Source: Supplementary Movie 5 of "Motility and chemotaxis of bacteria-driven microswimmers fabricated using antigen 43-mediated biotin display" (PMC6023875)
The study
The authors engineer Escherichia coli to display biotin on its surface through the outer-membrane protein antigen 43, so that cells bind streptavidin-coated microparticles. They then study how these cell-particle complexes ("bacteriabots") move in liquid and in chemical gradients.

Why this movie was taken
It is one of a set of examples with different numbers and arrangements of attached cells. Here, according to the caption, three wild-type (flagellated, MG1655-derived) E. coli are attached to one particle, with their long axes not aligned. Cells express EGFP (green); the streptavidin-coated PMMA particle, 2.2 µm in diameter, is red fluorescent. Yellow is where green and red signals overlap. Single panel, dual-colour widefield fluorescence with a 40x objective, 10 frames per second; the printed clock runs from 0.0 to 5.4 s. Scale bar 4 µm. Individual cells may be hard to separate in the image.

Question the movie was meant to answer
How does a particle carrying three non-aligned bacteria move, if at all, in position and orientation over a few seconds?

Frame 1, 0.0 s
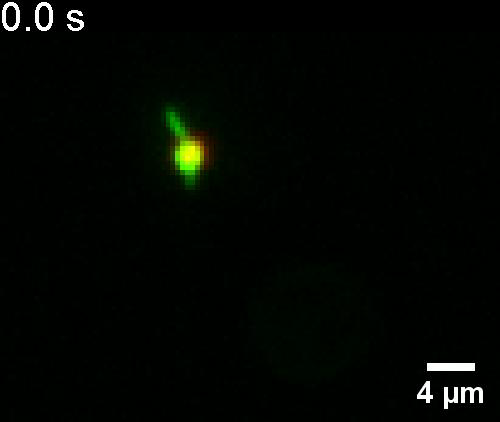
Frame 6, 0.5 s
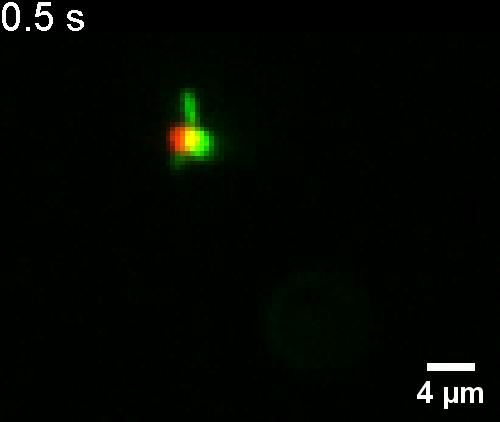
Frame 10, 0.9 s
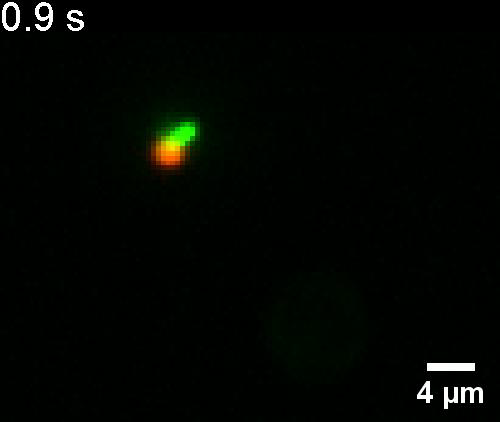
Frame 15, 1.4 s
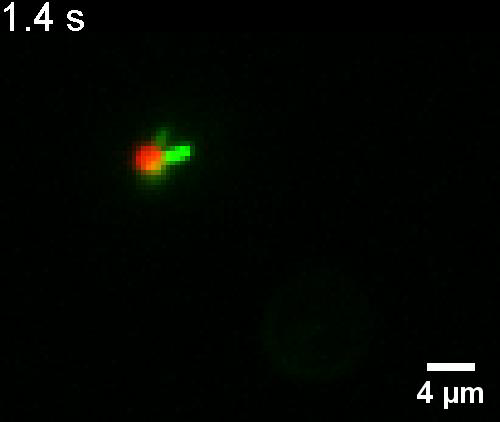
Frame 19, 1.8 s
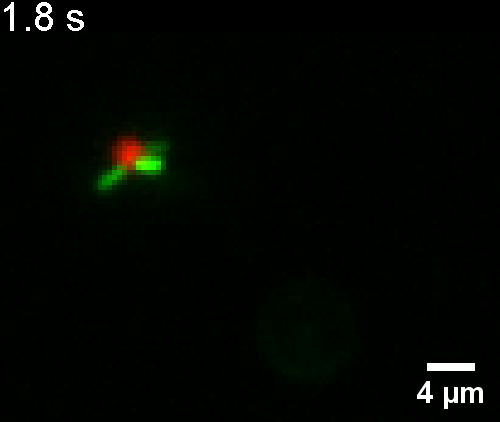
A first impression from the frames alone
The complex turns over repeatedly in the first 3 s, then keeps one face toward the viewer for the last 2.5 s. Seen: the order of the three cells tells which face is presented. At 0.1 s the long cell lies close to its 3.3 s orientation but the bright and dim cells are swapped, nearly a mirror image, as expected from about half a turn around an axis near the long cell. One face shows at 0.1-0.7 s, the other at 1.4-1.8 s, the first again at 2.0-2.1 s, and the second at 2.9 s and in every later sampled frame where the cells can be ordered. After that, the motion is mainly in-plane rocking, often with all three cells near focus. The notes describe single rolls and pivots but not this change of regime. Inference: roll torque may have fallen because one cell changed its flagellar state, or a nearby wall may have restrained the three-pronged body. Swimming bacteria are known to be drawn to and aligned by surfaces. Chance is possible with only three face changes.

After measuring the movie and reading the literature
Three-bacteria swimmer rolls, then nearly stops rolling
In one movie of one bead carrying three bacteria, the body rolled about 1.2 net turns in 2.8 s and then kept moving and rocking for 2.6 s with little further net roll; the cause was not tested.

In one complex, in one movie, three substantive face reversals occur by 2.8 s and none in the remaining 27 frames. The tests that would give a cause (flagellar imaging, focal height, longer recordings, more complexes) cannot be made from these files, so the cause is untested.

The three cells differ in length and brightness, so their order shows which face is towards the viewer. I looked at every frame. The first reader's sequence holds: one face in frames 2-8, the other to 19, the first again from 20, then the second from 29 to the end. Frames near 10 and 24-28 are edge-on and ambiguous.

I fitted a rigid body of three rods with depth-dependent blur to each frame and refined it with alternative poses. About the long-cell axis the body rolled about 436 degrees net by 2.8 s, in bursts, then about 40 degrees back in 2.6 s. Both mirror-image solutions and all smoothing strengths agree. Out-of-plane turning fell from 31 to about 18.5 degrees per frame; in-plane turning hardly changed. So the late phase is rocking in several directions, not mainly in-plane, and the last frames tilt towards edge-on again.

Is it a change of regime? A change-point test on roll gives p = 0.006-0.039. Against it, reshuffling the whole movie gives a final hold this long in 6-8% of cases and a hold this long anywhere in about a quarter, and total turning per frame differs little (p = 0.03-0.43). The evidence is moderate. The swimmer did not stop: step speed was 5.8 um/s early and 7.5 late.

The simplest account is that the summed motor torques changed when a cell switched flagellar state, but flagella are not seen. Chance is a serious rival. A wall is not excluded; continued translation and changing focus give it no support. Movie 4, with two non-aligned cells, keeps returning to edge-on views with no comparable hold (0 of 1), though its fit is poor. The other four movies do not test it.

The source paper reports poor processive motion and plots the 2D track in Fig. 2D-IV; I found no orientation analysis there or in the supplement passages searched. Beads driven by 1-3 E. coli are known to trace helices from near-constant torque, broken by changes attributed to flagellar state (PMC5604384). What is left as new is one directly visible case of roll slowing while translation continues: sound as an observation, weak on mechanism.

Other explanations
1) Chance in one unchanging stochastic rotation process (about 35%). For: block resampling of all 54 rotations gives a final one-face run of 27 or more frames in 6-8% and such a run anywhere in 22-27%; it predicts about 7.6 switches against 6 literal ones; the split was chosen after seeing the data. Against: change-point test on roll p = 0.006-0.039, not corrected for choice of axis; early-phase rotations alone would avoid a flip for 26 frames in 0.3-0.4% (post hoc).
2) A nearby wall restrains the body (about 12%). For: bacteria are drawn to surfaces (established), and height is not given. Against: translation is not slower; fitted focal offset keeps changing late by about 7 native pixels (roughly calibrated, sign ambiguous); tilting resumes at the end. Not excluded.
3) Tracking or reading artefact (about 3%). For: ambiguous edge-on frames and symmetric blur. Against: order is visible by eye and independent poses agree. The direction of roll in the laboratory cannot be known.

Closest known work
Nearest: PMC5604384 (opened by keyword): model and 3D holographic tracks of microbeads driven by 1-3 E. coli. Same: near-constant force and torque give helical segments, broken by sudden reorientations attributed to flagellar changes; torques of attached cells are summed. Left as new here: in one complex, the body's own roll is read from its arms and slows while translation continues.
PMC13086583 (opened by keyword): E. coli torque dipoles rotate discs near a wall. Same: flagellar torque turns a carried body. Differs: discs at a surface; no stop of roll in the passages read.
PMC5493761 (not opened, search abstract): rotors turned by captured bacteria.
PMC8291660 (not opened, search abstract): tumbling of free cells.

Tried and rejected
Skipped frames hiding late flips: rejected, all frames inspected. Loss of motility: not supported, step speed not lower. Mainly in-plane late motion: rejected (out-of-plane 18.5 deg rms per frame). Wall distance from the defocused ring: inconclusive; the ring spreads and drifts late and its identity is unknown. Movie 4 two-rod fit: residual about 438 per frame against about 178 in movie 5 (costs), and the script failed before its figure and movie 5 comparison, so the movie 5 run comes from a check and uses a slightly different face normal. A check failed and a check was a trial. Four sign starts gave close costs (9822-10044); the one with 160-degree jumps at frames 8-10 was not used. Output of a check was cut off before its null test, which was rerun in a check.

